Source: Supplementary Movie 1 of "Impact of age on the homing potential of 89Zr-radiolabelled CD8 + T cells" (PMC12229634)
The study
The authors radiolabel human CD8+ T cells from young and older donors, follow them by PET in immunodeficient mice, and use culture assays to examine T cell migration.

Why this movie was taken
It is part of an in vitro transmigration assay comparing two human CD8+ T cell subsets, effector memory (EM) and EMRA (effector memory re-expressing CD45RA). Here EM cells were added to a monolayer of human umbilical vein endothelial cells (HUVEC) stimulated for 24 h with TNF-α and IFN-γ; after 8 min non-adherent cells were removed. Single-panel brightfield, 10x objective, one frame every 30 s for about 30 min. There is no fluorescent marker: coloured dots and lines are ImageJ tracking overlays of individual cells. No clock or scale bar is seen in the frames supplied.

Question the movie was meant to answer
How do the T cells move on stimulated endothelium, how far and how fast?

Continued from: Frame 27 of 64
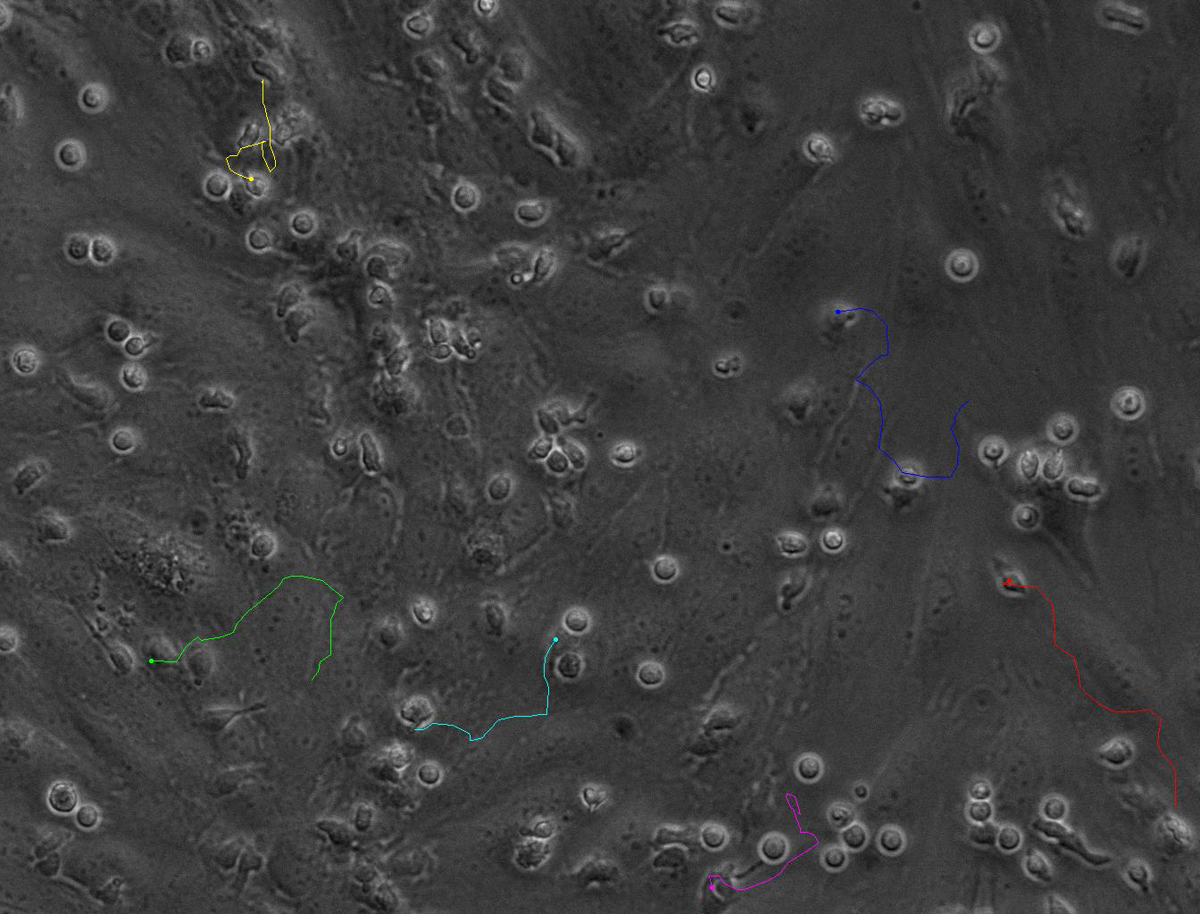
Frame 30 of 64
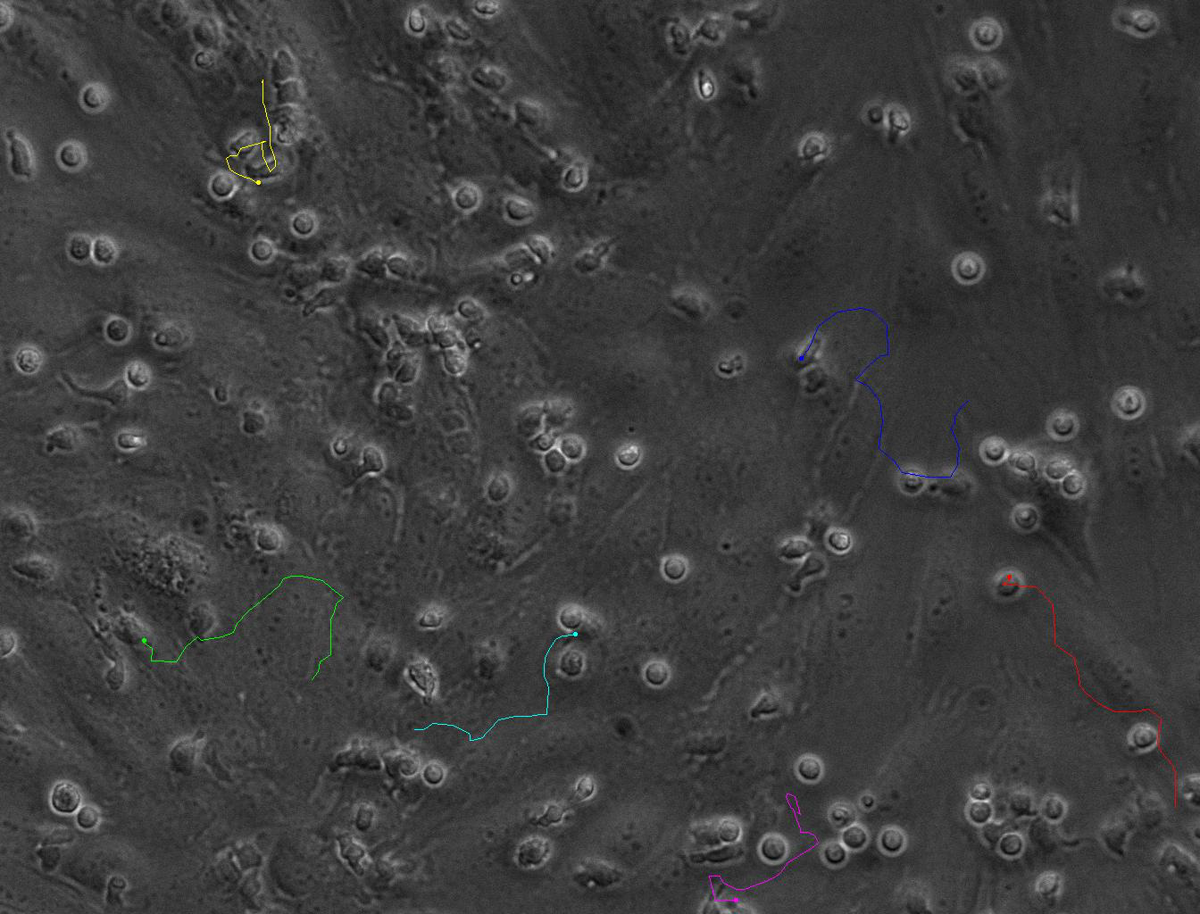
The T cells now move at very different paces. Over these 90 s one tracked cell stops outright and three slow, while the repeatedly curving one keeps its pace, covering over two diameters, and the one near the lower edge hooks back by about a diameter. The pauses are not shared, so they look like a routine part of each cell's own crawl cycle. The stopped cell had a fairly straight path; it draws in a thin, flat process, contracts and gains a full halo, so it now looks like the "parked" round cells. Its front probably collapsed while adhesion held.

Some untracked cells do the opposite. One of a touching round pair darkens within 30 s, flattens and moves about a diameter away, and cells in the crowded area draw into a larger, branching knot.

Nearby, an elongated cell rounds up within 30 s and then shrinks in place to a small, dark spot. Flattening on top should widen a cell, not narrow it, so this is the strongest candidate for crossing so far: the body would be leaving the upper surface through a small opening. Contraction or partial detachment remains possible.

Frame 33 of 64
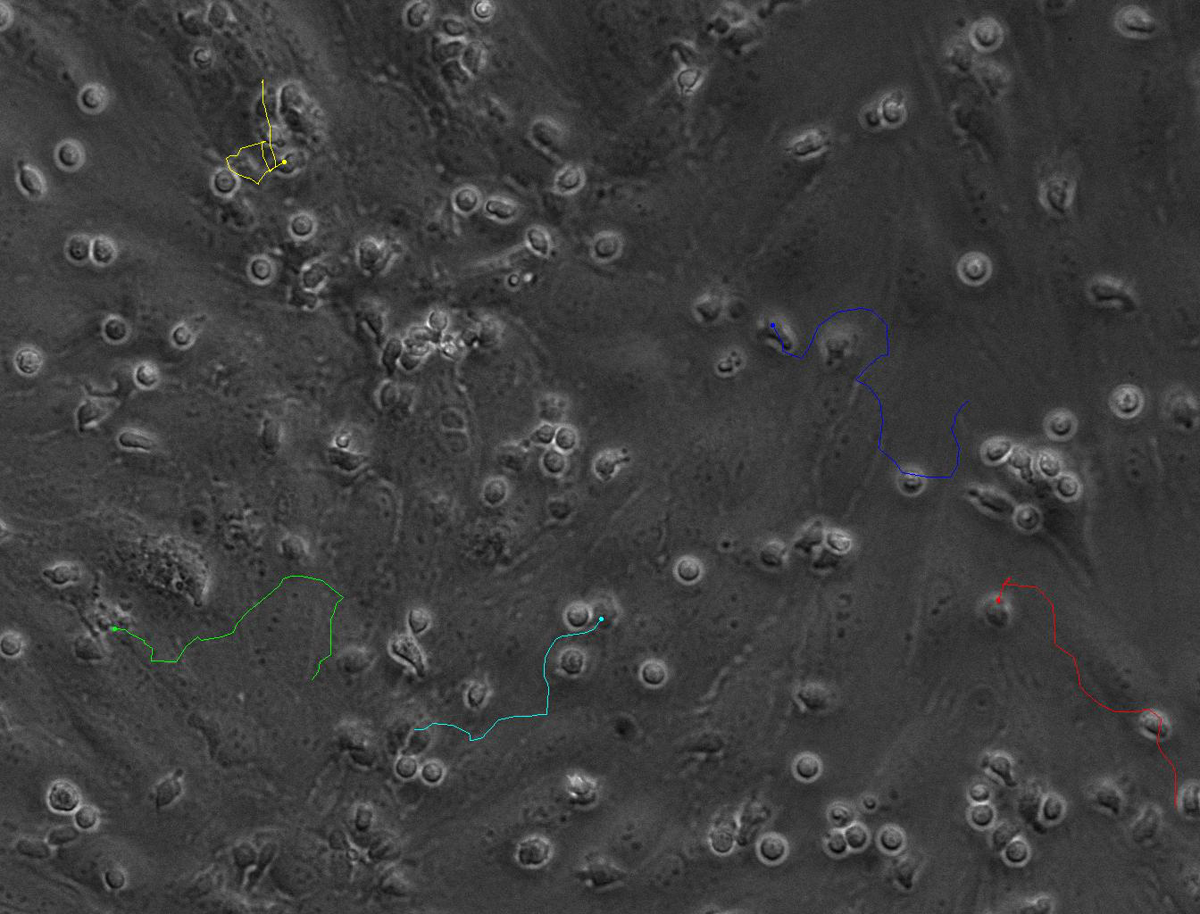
The T cells keep cycling between stopping and crawling, so the stops are brief. The tracked cell that had contracted and gained a full halo darkens, loses most of it and moves a diameter away on a new heading, which supports a front collapsing and re-forming while adhesion holds. Another tracked cell turns and leaves its dim neighbour, and a third crosses its own earlier path. The track near the lower edge ends, probably because its cell crawls out of view, so that is no evidence of crossing.

The crossing candidate goes further: the small dark spot fades within 30 s while a faint, fan-shaped outline wider than a cell appears beside it, and by 16 min only scraps of it show. A body that shrinks as a thin sheet spreads from the same spot is what passage through a small opening should look like, with the cell flattening below.

An untracked round, bright cell shifts about half a diameter and puts out a flat, halo-free process on its leading side, probably a protrusion probing the endothelium. In a nearby knot, three round cells stay packed while flatter ones move outward and fade. Contrast still changes both ways: one elongated cell flattens and dims as it moves, while a dim cell regains a halo.

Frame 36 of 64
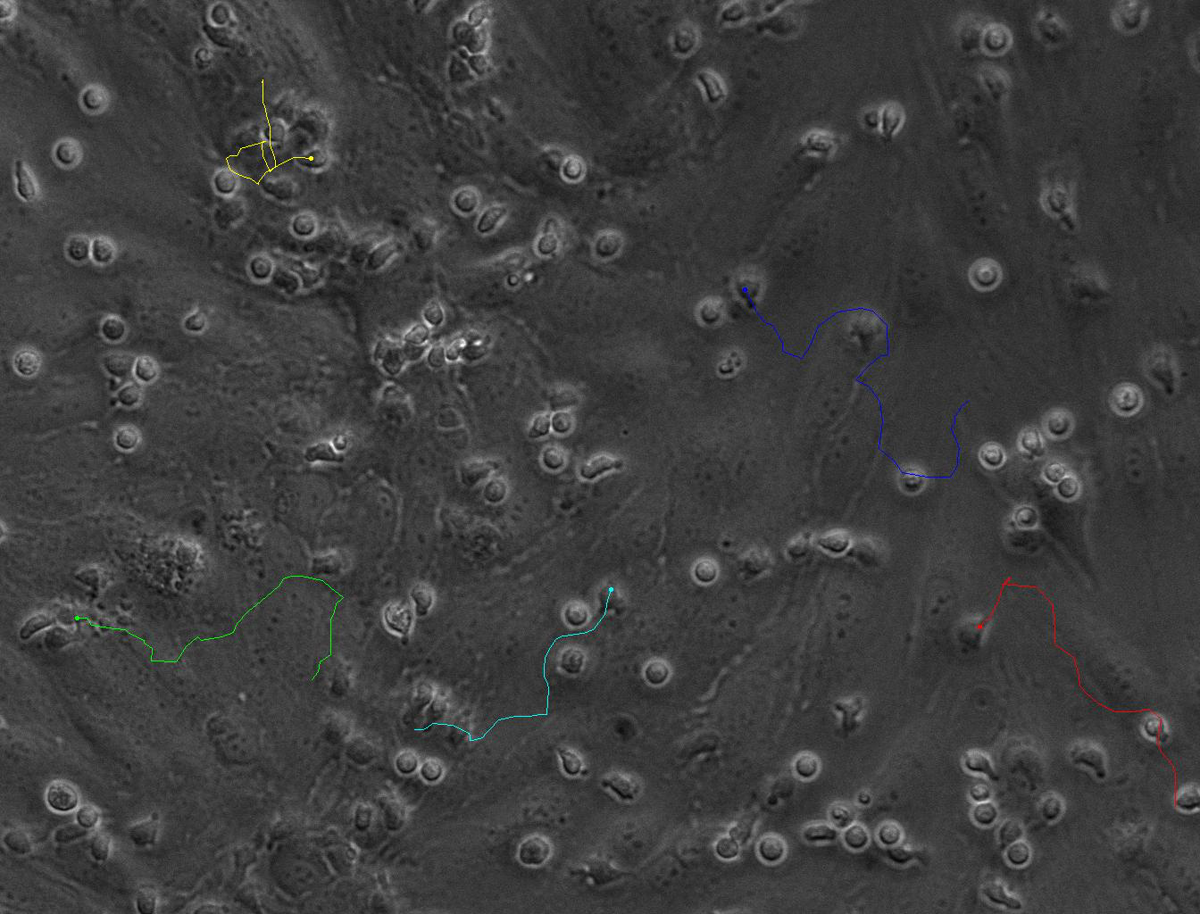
The T cells move in and out of contact with each other while they crawl. All five remaining tracked cells advance between one and two diameters, one drawing clear of its round neighbour and another regaining a halo as it turns. A compact, bright lump opens into two elongated cells that crawl apart over 90 s; two overlapping cells separating would explain this far better than division, which does not happen that fast.

The crossing candidate's faint outline breaks up and is lost against the bare endothelium by 17.5 min, and no cell is seen crawling away from the spot. Going under and spreading very thin fits best; without a marker below the monolayer this stays unproven.

The round cell with the flat, dark process moves on toward it, and by 17.5 min its body is smaller and its halo opens on that side. The process therefore leads. In other work, T cells push such protrusions through endothelial junctions to explore beneath before the body follows (PMC5810271). A nearby rod-shaped cell does the reverse of spreading, contracting almost in place into a haloed sphere while still attached, probably by cortical myosin contraction.

Elsewhere, an elongated cell loses its halo and fades to a faint, flat shape, which tight spreading would explain as well as crossing.

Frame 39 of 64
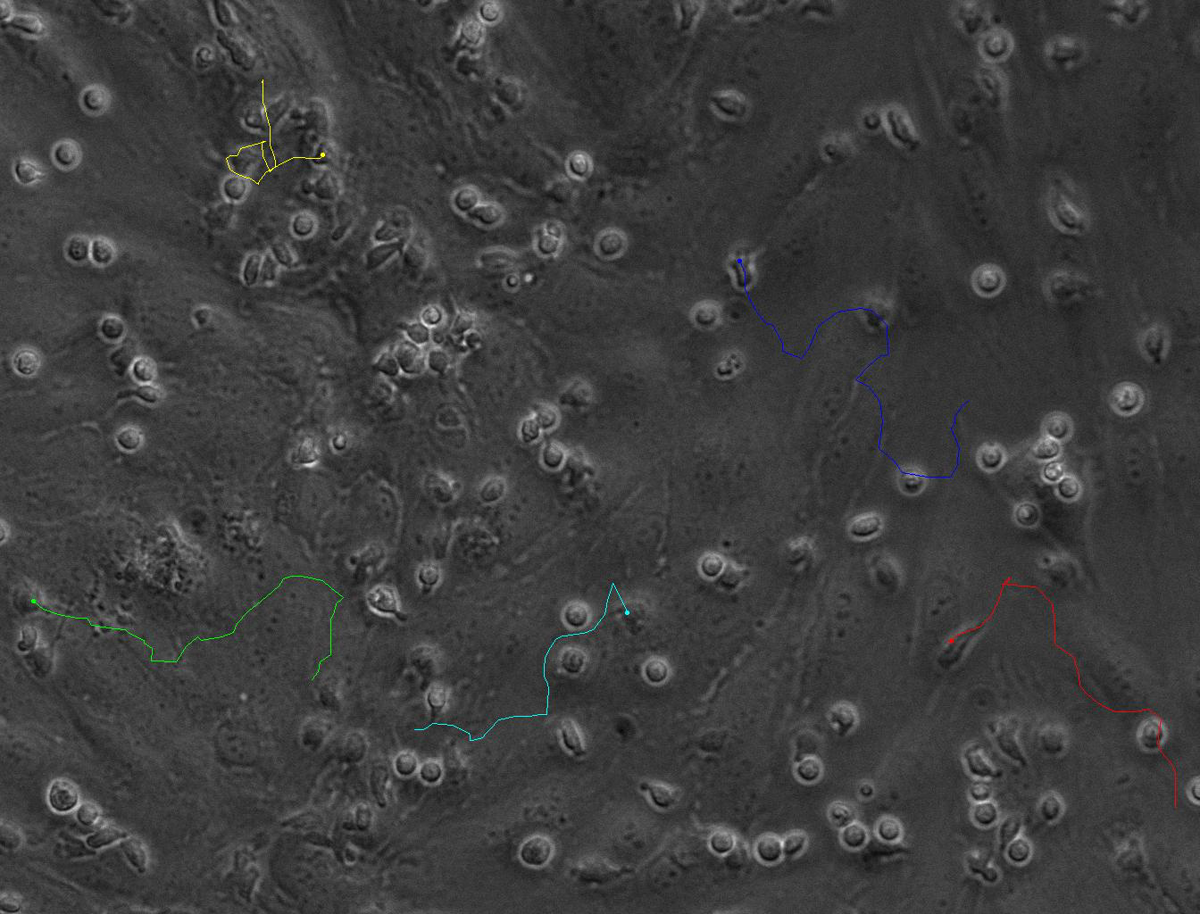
The T cells keep crawling, and this interval shows how quickly their fronts can be reset. One tracked cell swings sharply, by well over a right angle within about a minute, and moves off slowly on its new heading, while another holds its course for nearly two diameters. Two more advance about a diameter and stretch into narrow, low-halo forms; the one in the crowded patch creeps only slightly.

An untracked elongated cell leaves its dim neighbours, rounds into a bright sphere, then elongates again within about a minute while still moving. Rounding therefore need not mean a stalled front, as I earlier implied; contractility may briefly outweigh spreading as the cell shifts its adhesions. Other clustered T cells tighten into a rosette, so contacts are still forming.

The cell that had followed its flat process now shrinks almost in place to a small, dark spot edged by a partial halo. As with the earlier candidate, the body narrows rather than widens, so passage through a small opening fits better than flattening on top. A second haloed cell dims within 30 s, which either would explain. Neither is proven.

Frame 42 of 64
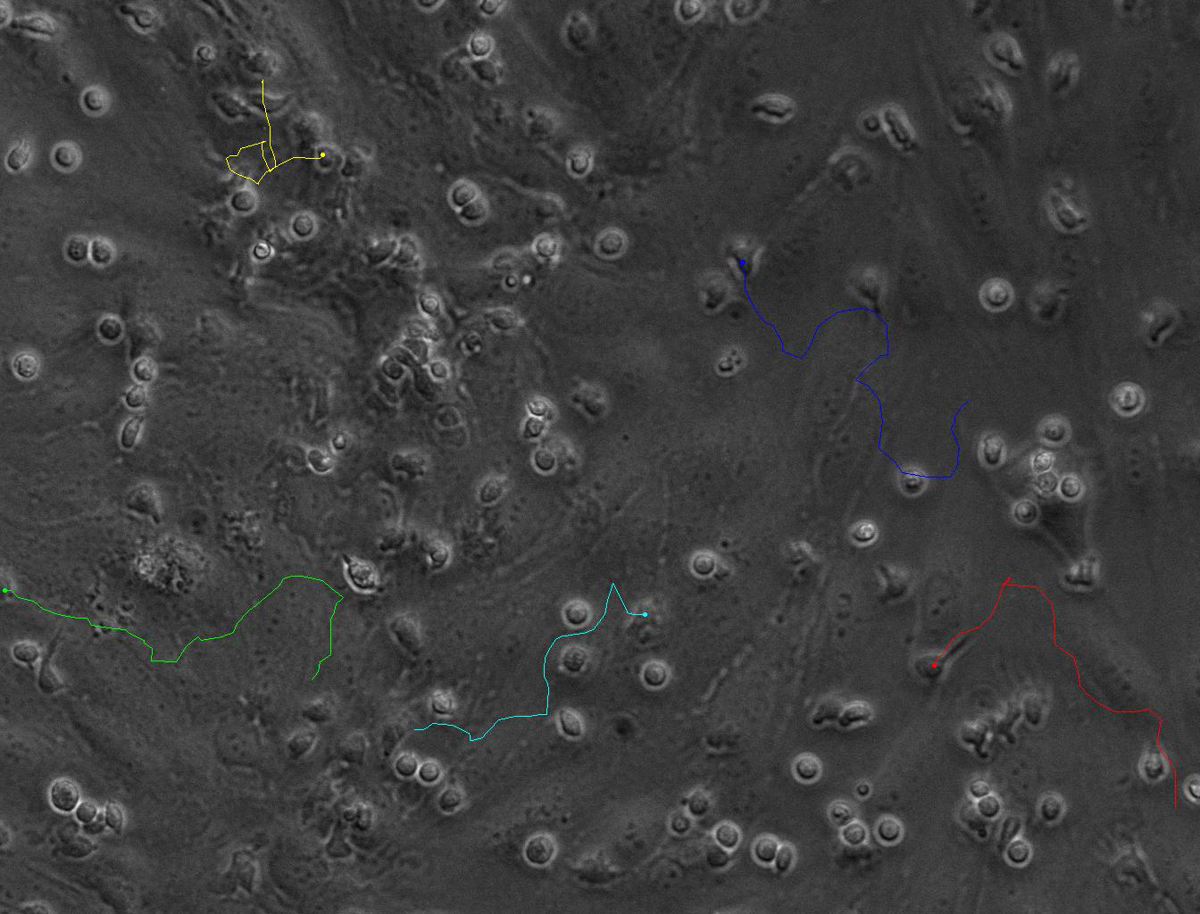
The T cells are slowing unevenly, and the tracked ones are now in different phases of the crawl cycle. The one that had held its course reaches the edge of the field after another diameter, and another advances about a diameter with its body in front and a thin tail stretched behind, a clear case of a uropod trailing the direction of travel. One that had stretched into a narrow form stalls and broadens into a wedge, probably as its front loses a single dominant direction. The cell in the crowded patch shows no net advance.

Just behind the stalled cell, a round, haloed cell flattens within 30 s and shifts toward it. The rosette loosens as its members elongate and one crawls outward, so these contacts remain temporary.

The shrinking cell with the former flat process dwindles further over 90 s to a faint crescent, while a thin outline about one and a half diameters wide spreads beside it. Body loss at one point with a flat sheet growing next to it, and no departure, repeats the earlier candidate's sequence. Diapedesis is the best reading of both, though a very thin cell on top cannot be excluded.

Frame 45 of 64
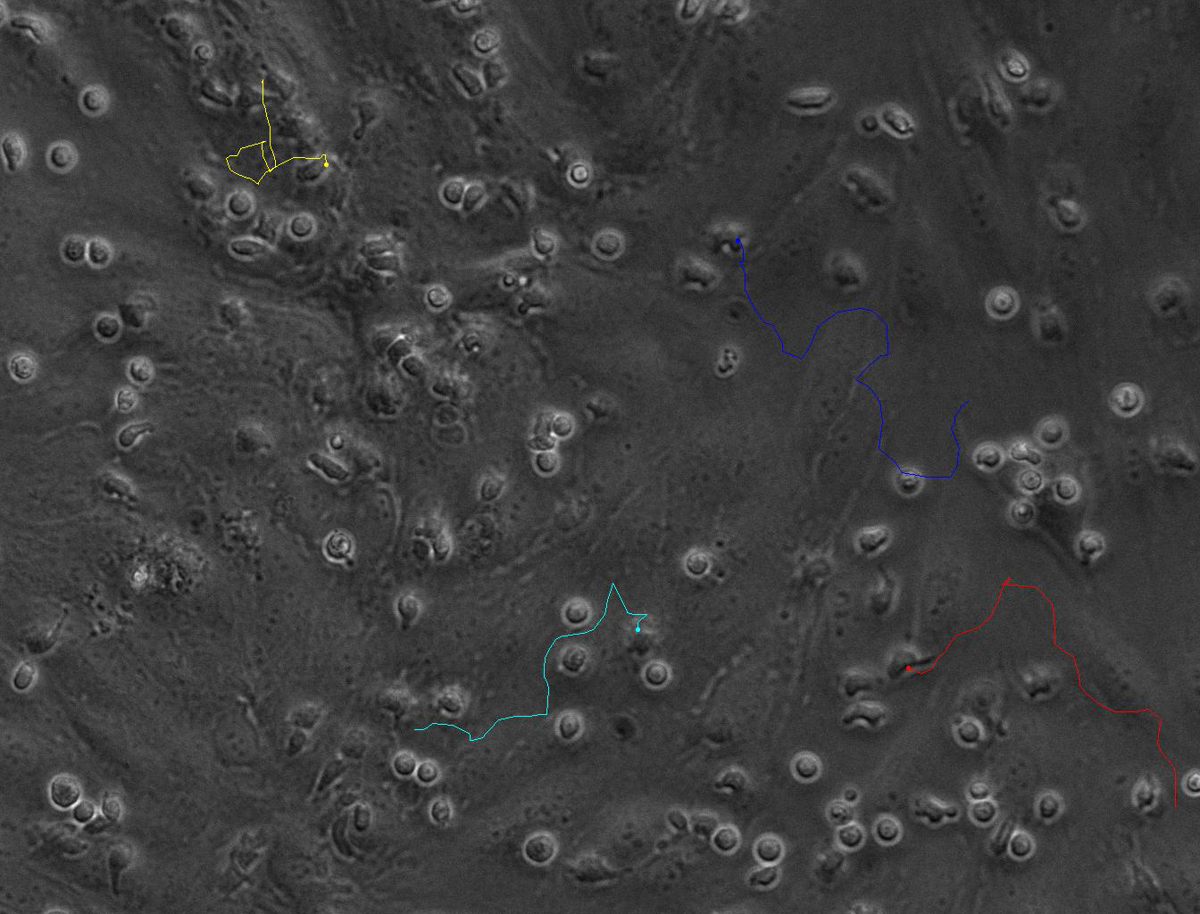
The T cells remain motile, but the tracked ones gain little ground over these 90 s. The wedge-shaped cell that had stalled creeps forward by most of a diameter, so its front was only briefly undecided. The one with the thin tail turns, advances about a diameter and shortens its tail, as expected when myosin pulls in a uropod. The other two change heading and gain less than a diameter. One track ends at the field's edge, so its loss is not evidence of crossing.

The dwindling crossing candidate disappears: its crescent and broad outline are still just visible 30 s in, then gone by 21.5 min, with no cell seen leaving the spot. The whole change, from round haloed body to nothing visible, took about five and a half minutes, consistent with slow passage beneath the endothelium.

Untracked cells stay active. A spindle-shaped cell moves about a diameter while rounding up, whereas a small bright sphere gives way within 30 s to a spindle close by, probably the same cell spreading. In the crowded area, a knot of round cells opens within about a minute, and some become broad, nearly halo-free shapes. Losing neighbour contact may free membrane for adhesion to the endothelium; these cells remain visible, so passage is unproven.

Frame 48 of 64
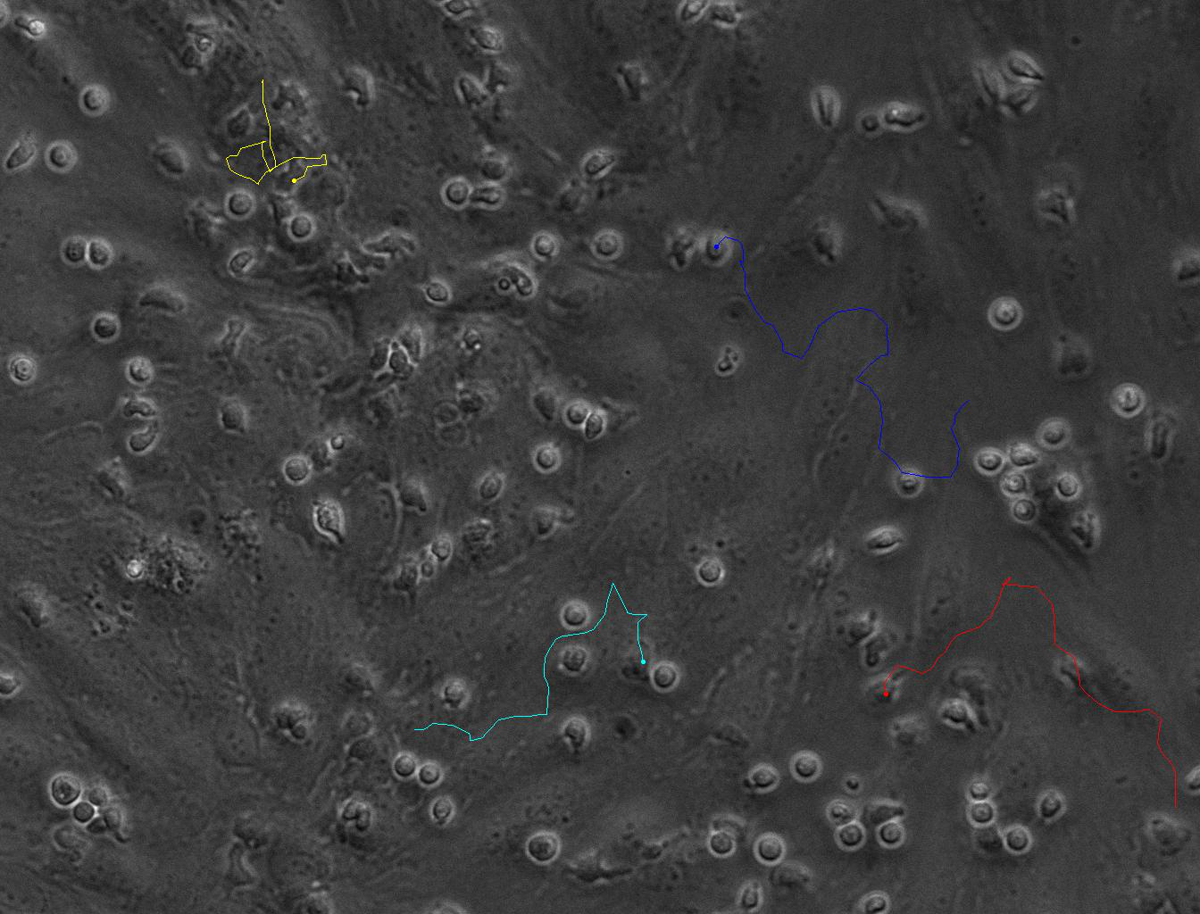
The T cells regain ground after the slow interval, which supports pausing rather than a loss of motility. All four remaining tracked cells advance about a diameter. The one in the crowded patch doubles back, the cell that had stalled as a wedge curves round beside a neighbour and regains a halo, and a dim one creeps up to a round cell. The cell with the thin tail is now compact, so rear retraction has probably kept up with its front.

A large, bright, granular untracked cell that was already crawling lets its rounded body re-polarise over these 90 s. The body moves about a diameter away from a short process that becomes a distinct tail, a good example of a uropod forming behind a moving cell. Nearby, an elongated cell does the opposite, rounding up and gaining a halo while it shifts.

Contacts keep turning over: a cluster of four opens, and one member leaves dim and flat beside the rest. It stays visible, so this shows spreading at most, not proven crossing.

